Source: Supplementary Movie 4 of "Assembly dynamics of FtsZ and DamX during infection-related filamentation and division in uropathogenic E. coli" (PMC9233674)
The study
The authors infect cultured human bladder epithelial cells with the uropathogenic E. coli strain UTI89 in a flow chamber, then expose them to human urine for about 20 h so that bacteria, some of them grown into long filaments, are released. They collect the released bacteria and film their growth and division.

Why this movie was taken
It is part of the basic description of filament fates after infection. Released bacteria were washed, resuspended in LB, placed on an LB-agarose pad and imaged live at 37 °C. This is a single greyscale transmitted-light view (the methods describe bright field), with no fluorescent marker shown. The strain is UTI89, either wild type or carrying a plasmid for cytoplasmic sfGFP; which one is not stated for this movie. The printed clock runs from 0 to 171 min over 58 frames, about 3 min apart. Scale bar 20 µm.

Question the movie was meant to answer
What happens to a filament released from infected bladder cells when it is placed on rich growth medium and followed over time?

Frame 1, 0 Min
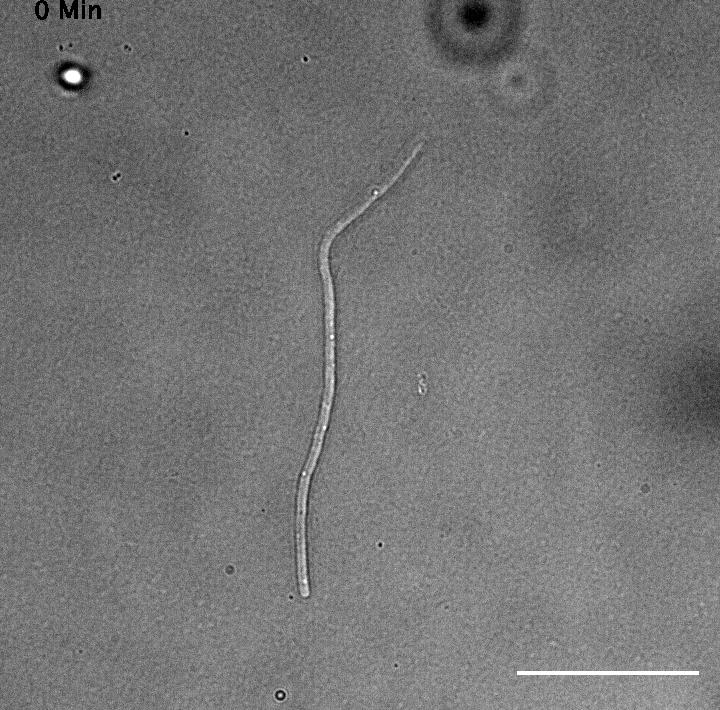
This is a single uropathogenic *E. coli* that kept elongating during bladder-cell infection without completing division. At about 54 µm by the scale bar and roughly 1 µm wide, it is more than ten times the usual few-micrometre length of a rod, so its side wall kept being built while cytokinesis was held back. In normal *E. coli*, FtsZ polymerises into a ring at midcell, and the divisome it recruits builds the septum. The Min system and the nucleoids keep that ring away from the poles and off the DNA. In UTI89, SulA, which blocks FtsZ assembly, and DamX, a septal cell-wall-binding protein, have both been linked to infection-related filamentation. None of these proteins is visible here, because contrast comes only from transmitted light.

The filament now sits on rich LB at 37 °C, away from urine and host cells. The test is whether it resumes division, and where, or only lengthens, stalls or lyses.

For now it looks intact and undivided: its outline is continuous, with no clear constriction, though a complete thin septum could escape bright field. Its bends show a flexible envelope, probably shaped by confinement or settling. The small refractile spots along it are unidentified, perhaps inclusions or attached debris. One frame cannot show whether it is growing.

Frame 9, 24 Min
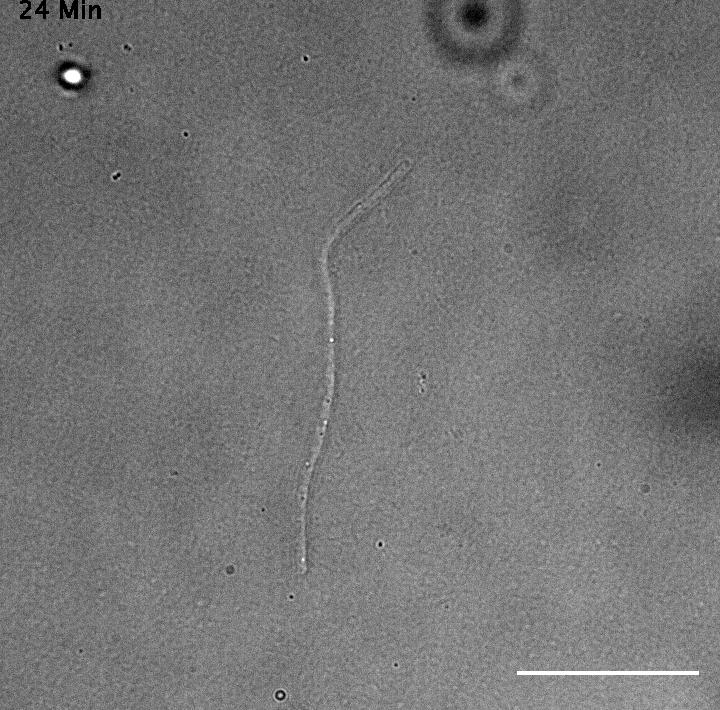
The filament is shrinking and losing optical density instead of growing on the LB. Its length falls steadily from about 54 to about 49 µm, starting in the first minutes, and both ends draw inward. The refractile spots also move closer together by a similar fraction, so the whole body contracts; no piece has broken off.

Uniform contraction fits a loss of turgor. In other work, the *E. coli* wall was stretched by about 10% relative to cells whose turgor had been removed (PMC8418109), close to the roughly 9% shortening here. The fading cytoplasm, down to about half its contrast in the middle and less near the ends, suggests that contents are leaking through a damaged envelope. Osmotic water loss alone should concentrate the cytoplasm and raise its contrast. Some fading could come from a focus change, but nearby particles stay sharp and defocus would not pull the spots together.

The wall shows no clear bulge or sudden burst, so this is probably slow lysis, perhaps from damage during infection, urine exposure or transfer. A faint pale spot just off the inner side of the main bend at 18-21 min could be a first bit of expelled material or passing debris. No constriction appears. The intact outline at the start therefore did not establish that the cell was healthy.

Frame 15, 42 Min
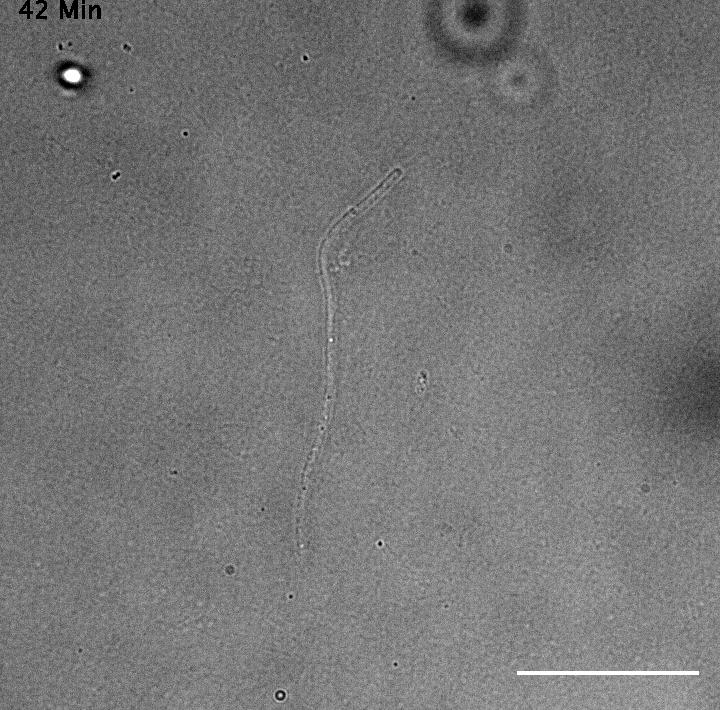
The filament's envelope now appears to have given way locally. At 27 min a small granular body appears against the inner side of the main bend. It grows into a cluster of rounded blebs by about 33 min, then stays there with little further change. Its stepwise growth beside the cell fits cytoplasm or membrane vesicles pushed out through a wall defect better than drifting debris, although the hole itself cannot be seen. Curvature may have favoured failure here, but that is a guess.

The body keeps contracting at roughly the earlier pace, from about 49 to 45 µm, while the spots near the lower end move toward the middle. Shortening therefore began before the visible extrusion and did not jump with it, as expected if pressure was already falling through a smaller leak. Much of the filament is now a faint, hollow-looking outline, so the wall probably remains as a tube around depleted cytoplasm. The earlier picture of slow lysis without a visible bulge now needs this local outflow added. No septum or regrowth is seen.

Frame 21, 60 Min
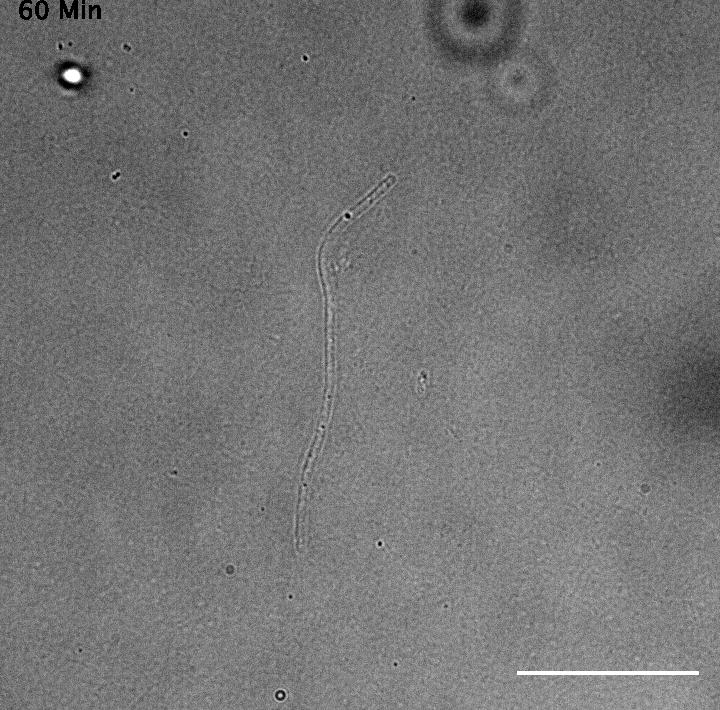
The filament's contraction has slowed to less than half its earlier pace and become one-sided, so most of the elastic wall strain has probably been released below the bend but not yet around it. The body loses roughly 1.5 µm over these 18 min, against roughly 4 µm in the previous interval. The dark granules in the lower half now move by only about 0.4 µm. The arm above the bend keeps nearly its former pace: its pole and granule both shift about 1 µm toward the bend while their spacing hardly changes. That arm therefore moves largely as a unit, and the remaining shortening lies mostly in the stretch through the bend, beside the blebs. Slight outward bowing there may add a little.

The lower half now shows the same double, hollow outline, which fits a wall sacculus persisting after much of the cytoplasm has gone. The granule above the bend darkens and others stand out near the upper pole, perhaps condensed remnants, though a small focus change could also do this. The bleb cluster does not grow, so visible extrusion has ended. No septum or elongation appears on LB.

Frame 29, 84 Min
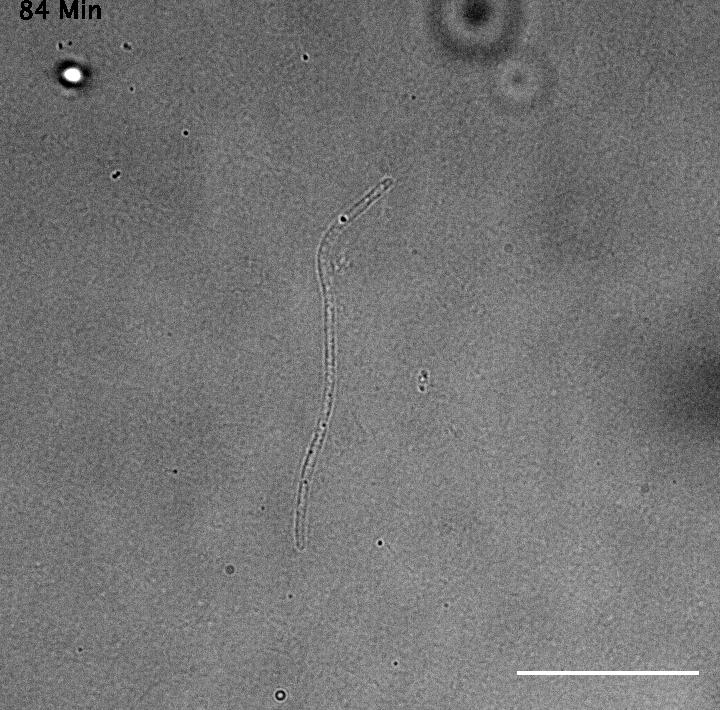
The filament behaves as a dead, depressurised shell, with only a little residual slackening left. The arm above the bend still creeps toward it: its pole and dark granule move together by roughly half a micrometre, mostly by 75 min. The lower pole stays put, so the wall is close to its relaxed length. Slow draining of remaining solutes, or settling of the limp envelope against the agarose, could produce this last movement.

Much of the body remains a pale interior between two thin edges. The unbroken outline suggests that the peptidoglycan sacculus has kept its shape without being digested apart, and the bleb cluster stays the same size, so there is no sign of renewed outflow.

In other work, healthy *E. coli* in rich medium at 37 °C doubles about every 20–30 min. After 84 min without elongation or a septum, a long lag looks less likely than death. No growing neighbour is visible, however, to confirm that this area of the pad supports growth.

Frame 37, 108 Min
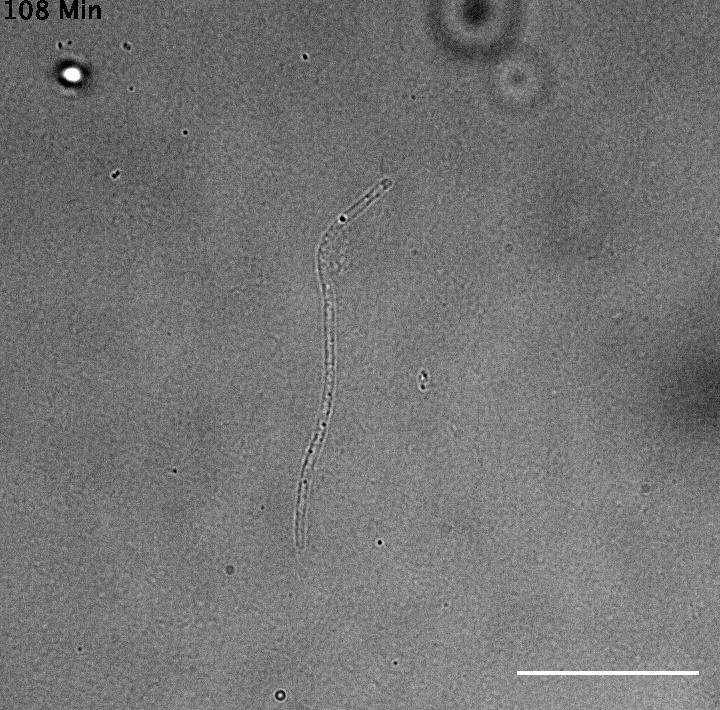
The filament remains a dead, depressurised shell, and its last slackening has essentially ended. Both poles and the dark granule above the bend hold their places to within a few tenths of a micrometre, which is no more than the jitter of nearby particles. The wall has therefore probably reached its relaxed length, and it keeps its bent shape without internal pressure.

The only possible change is at the bend, where the bleb cluster looks paler and more spread out, reaching up the inner side of the curve from about 96 min, while the wall edge beside it is harder to trace. Expelled membrane or cytoplasm may be loosening and dispersing, or a little more material may be seeping out. A slight focus shift could give much the same look, so renewed outflow is not established.

The rest of the sacculus stays continuous and pale inside. With no elongation or septum by 108 min, recovery on LB looks still less likely.

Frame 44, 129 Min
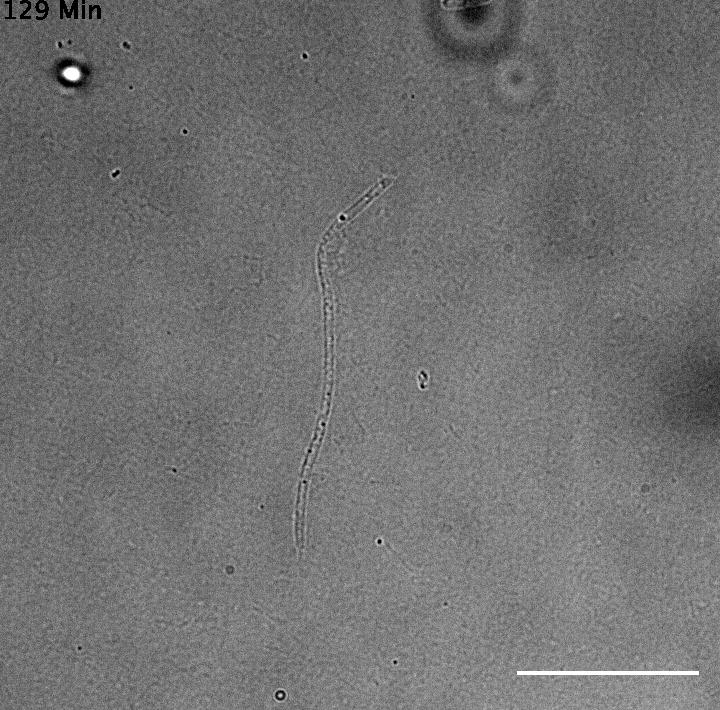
The filament remains a dead, relaxed shell. Its poles and granules keep their positions relative to nearby particles to within about 0.2 µm, and it makes no septum or new length. The bleb cluster at the bend fades a little further without enlarging, so the expelled material is probably dispersing rather than being replenished, although focus may contribute.

From about 120 min both poles look less rounded, with faint lines extending past the tips. The sacculus ends could be flattening or collapsing, but similar faint streaks appear on the pad away from the cell, so a slight focus change or creasing of the agarose is just as likely. This is not growth, because the granule near the upper pole does not move outward.

At 129 min a rod-shaped outline, about 5 µm of it visible, appears at the field edge beyond the upper arm. It may be another bacterium that has swum, drifted or grown into view. If it elongates or divides, it would supply the missing evidence that the pad supports growth and that this filament's failure is its own.

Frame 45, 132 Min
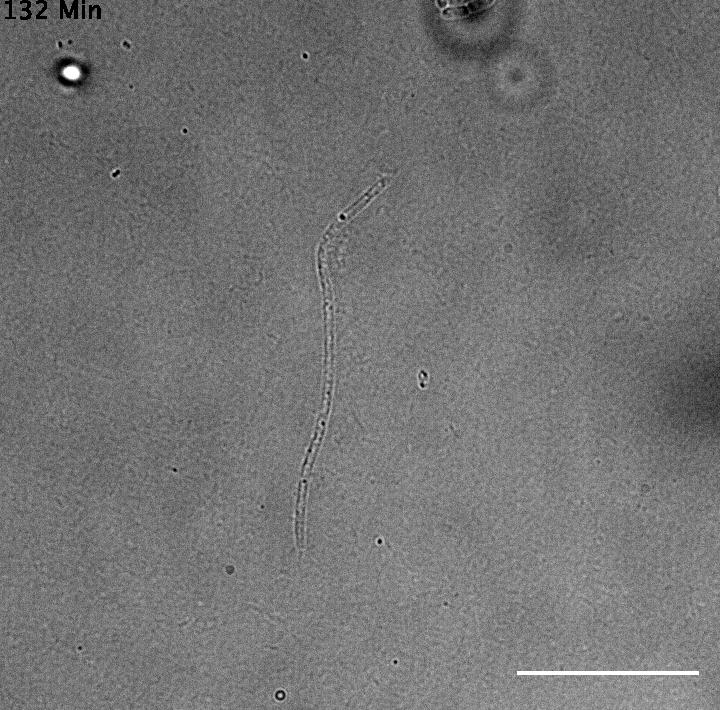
The bacteria beyond the upper arm now look like a small group rather than a lone rod. At least two rod outlines lie side by side, and the visible edge of the group reaches about 1 µm further into the field than it did 3 min ago. A microcolony that elongates and divides would push its outer cells across the agarose like this, which would suggest that the pad supports growth. Swimming or drift of the whole cluster is still possible, since most of it is out of view and no division has been seen. A loose bright particle on the other side of the field moves about 0.5 µm the opposite way, toward that edge, so the liquid around the cells may be starting to shift.

The filament takes no part in this. Its poles and the granule above the bend stay in place, and no septum forms. A spot just below the bend and a slight step in the wall of the lower half look sharper, perhaps from wrinkling of the slack envelope, but one frame with a small focus change could do the same. If the neighbours keep advancing, failure of the medium becomes a weaker explanation for this filament's death.

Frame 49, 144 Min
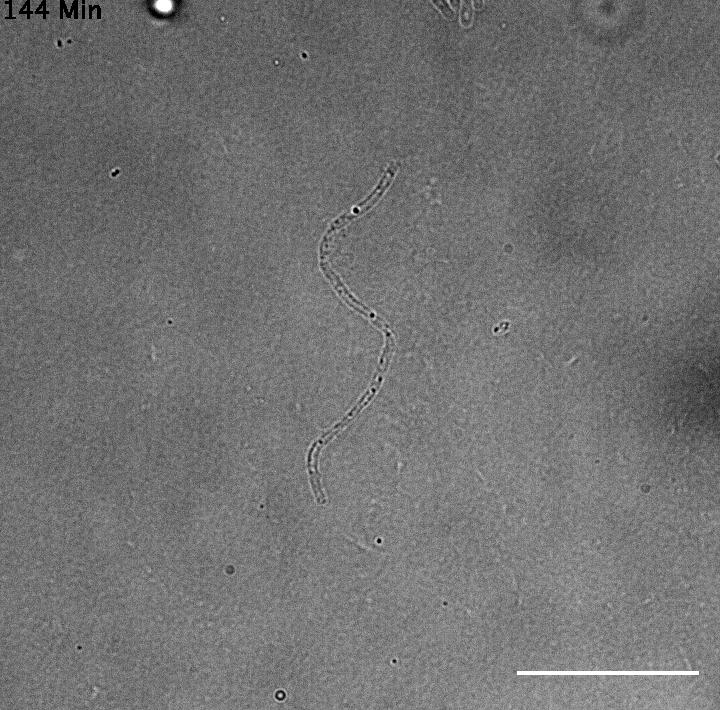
The dead filament comes loose and is then bent passively, showing how limp yet coherent its wall is. By 135 min both poles have shifted 1-2 µm in the same direction and the granule above the bend has switched contrast. Particles stuck beside the cell stay sharp and in place, so the body itself probably lifted off the surface. A loose bright particle and free debris move the same way from 135 min onward, the particle by about 1 µm every 3 min, which points to liquid flow rather than motility. Between 141 and 144 min the movement becomes much larger: the debris jumps several micrometres, the bright particle leaves through the field edge, and the filament is thrown into an S-shape. This is not regrowth: the length along its curves remains about 45-46 µm within the error of tracing, and no septum appears.

The sacculus survives as one piece, so its peptidoglycan is still largely continuous despite the presumed defect. At 141 min a small round body, perhaps a vesicle, sits at the lower end of the bend; by 144 min it and the bleb cluster have left, probably swept away or dispersed. The earlier bent shape evidently depended partly on confinement or adhesion.

The neighbouring rods have also rearranged, so their earlier advance can no longer be taken as evidence of growth.

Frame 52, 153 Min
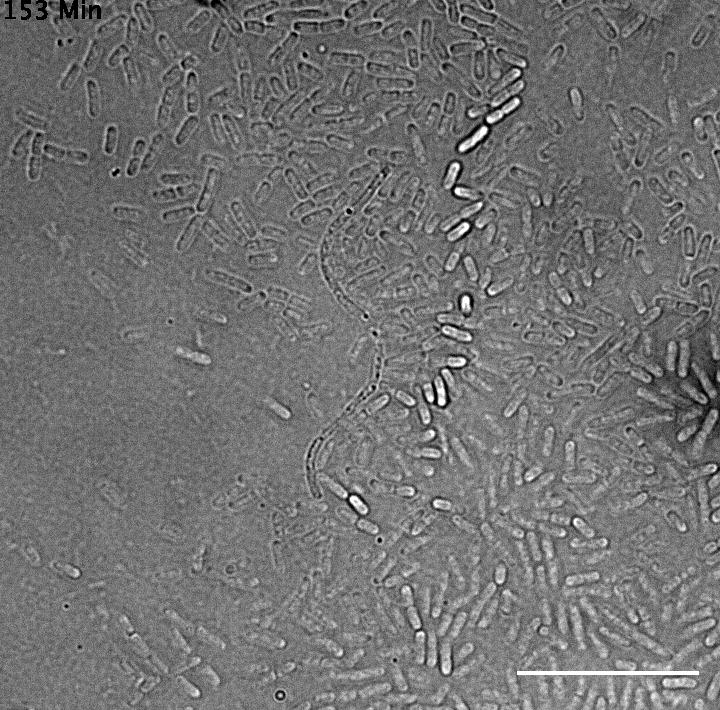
Normal-length rods flood the area around the dead filament, and they cannot be its offspring. A few appear at the field edges by 150 min, and three minutes later there are hundreds, thickest on the side where most had entered. Division takes many minutes per doubling, so this is an arrival, by swimming, liquid flow or spreading of a dense population. They lie at several focal depths, which fits a liquid film between pad and glass.

The rods are mostly 3-5 µm long, and many lie end to end or in pairs, as recently divided sisters would. The authors' legend attributes them to filaments outside the frame that reverted to rods. Failure of the medium is therefore a weaker explanation for this filament's death, though no division is seen here.

The filament only moves passively. Its middle shifts about 1.5 µm away from the side of the incoming crowd, but about 1 µm of that happens by 150 min, while only a few rods are in view. Flow in the film is thus a better explanation than direct pushing for most of it. The filament still traces as one shell of about its earlier length, although crowding hides parts, with no sign of fragmentation into rods.

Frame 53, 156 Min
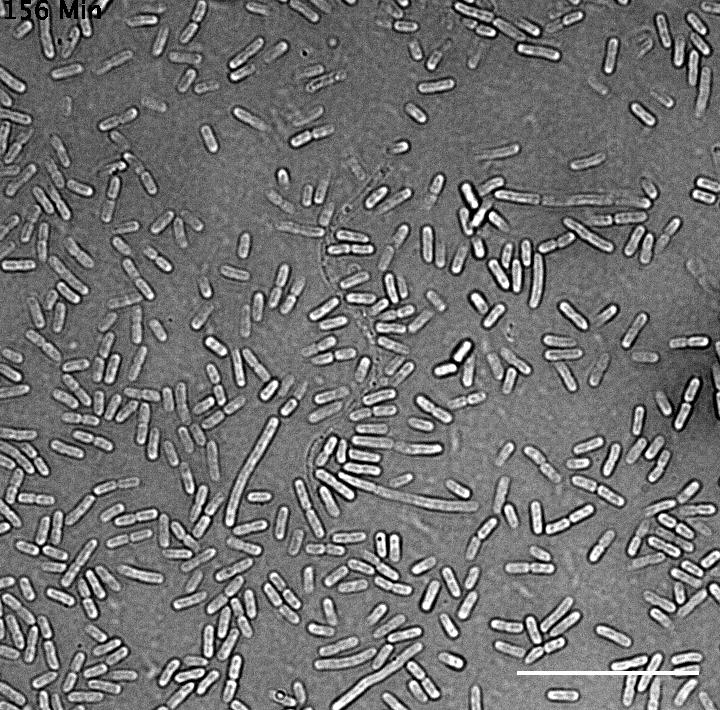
The incoming bacteria have spread around the dead filament and come to lie mostly in one layer, as expected if they settled or the liquid film thinned, though refocusing may contribute. They now occupy the previously bare side while thinning out on the other, so swimming or flow has redistributed them; three minutes is too short for growth to do this.

Many are caught dividing: rods pinch at midcell or lie as end-to-end sister pairs, the arrangement FtsZ-directed septation produces. This strengthens the case that cells have multiplied nearby and that the filament's failure was its own. A few cells reach about 12-17 µm, and one seems constricted nearer one end, so some may be shorter filaments still dividing, but their origin is unknown.

The filament survives as a faint shell along nearly the same path. Its empty look contrasts with the rods' dense, refractile cytoplasm. Several rods lie against or over it, perhaps trapped there, and none can be shown to derive from it.

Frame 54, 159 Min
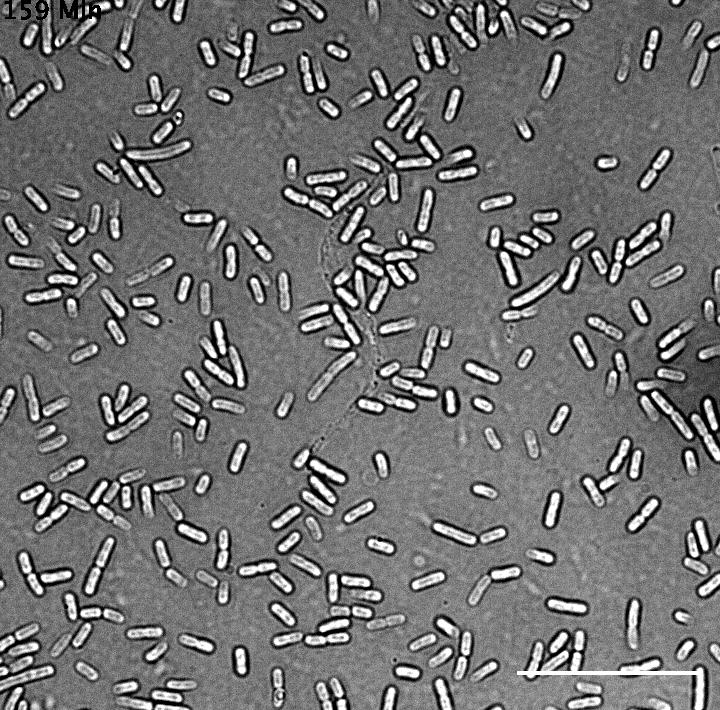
The rods around the dead filament are still mobile, so the previous note's idea that they had settled holds only loosely. Almost none keeps its place over 3 min, the field is sparser, and the three longest cells are no longer recognisable in view. Their loss says nothing about whether they divided, because growth and septation are far slower than this turnover. Swimming or flow in the liquid film probably carries the cells, and several rods with one end blurred seem to tilt out of the surface. Pinched rods and end-to-end pairs remain common, but no single division can be followed.

The filament stays behind while the rods move on, so its wall remnant is probably stuck or snagged. Its upper curves persist, while its lower part, hooked before, now runs nearly straight to a few rods that may hide its end. That fits passive bending of a limp shell. Rods remain bunched along its upper half, perhaps caught by the remnant. It shows no sign of regrowth.

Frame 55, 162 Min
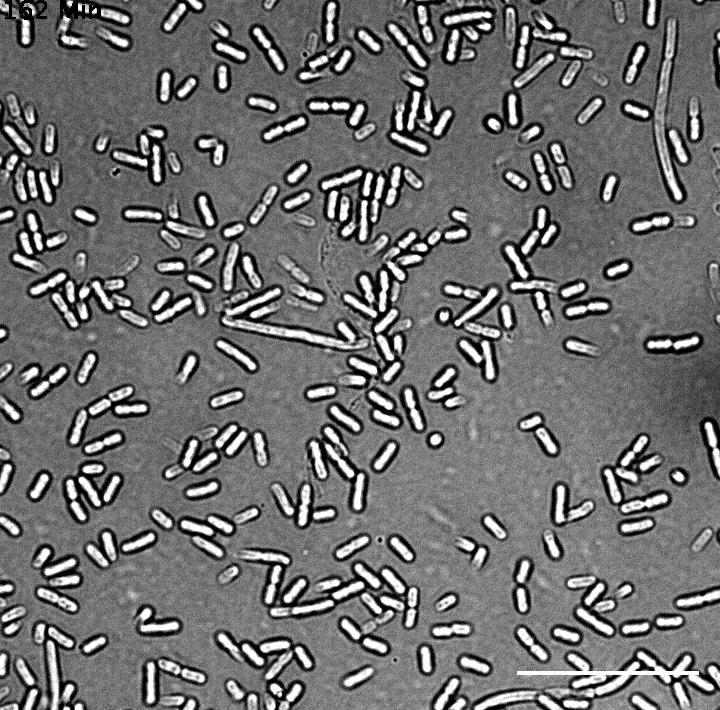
Longer bacteria now arrive among the mobile rods, so the incoming population includes filaments that look intact, unlike the dead shell. One is about 20 µm long, another about 16 µm lies across to the shell's middle, and a third enters at the lower edge. None was in view 3 min earlier, and growth cannot build such lengths in that time, so swimming or flow brought them. Their dense contrast suggests retained cytoplasm. The longest has slight narrowings that could be septa forming, though this is unproven. Whether these are infection-derived filaments still resolving is unknown.

The rods have again almost all changed places, and several small round profiles are probably rods standing end-on in the liquid film. Pinched rods and sister pairs remain common, but no division can be followed.

The dead filament's upper curve stays put, which supports local attachment. Its straight lower stretch is no longer traceable beyond a short piece; it may have bent again, lifted or been covered, so breakage cannot be judged.

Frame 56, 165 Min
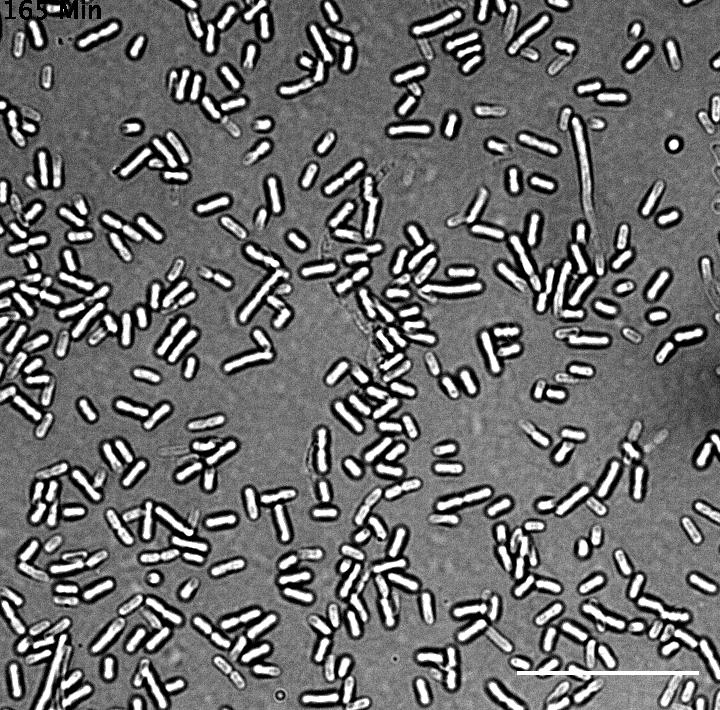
The living bacteria keep moving past the dead shell, so the changes over these 3 min are traffic rather than growth. The intact filament lying across the shell's middle has gone. A single one about 17 µm long now lies off to one side with its lower end blurred, as if tilted out of the surface. It may be the 20 µm filament displaced and foreshortened, so its shorter appearance is not evidence of division. Pinched rods and end-to-end pairs remain common, fitting a population in active division, but no septation can be followed.

The dead filament's upper curve stays put, and with the overlying filament gone, its middle shows again as a faint double edge. A thin strand beside a rod farther down keeps its place in both frames and may be the lost lower part, but the link between them is hidden, so breakage is still unresolved. Rods remain about twice as dense along the middle as elsewhere, yet almost none can be matched to a rod there 3 min ago. The anchored remnant therefore probably snags passing cells briefly; lasting adhesion is less likely, though short-lived specific binding cannot be excluded.

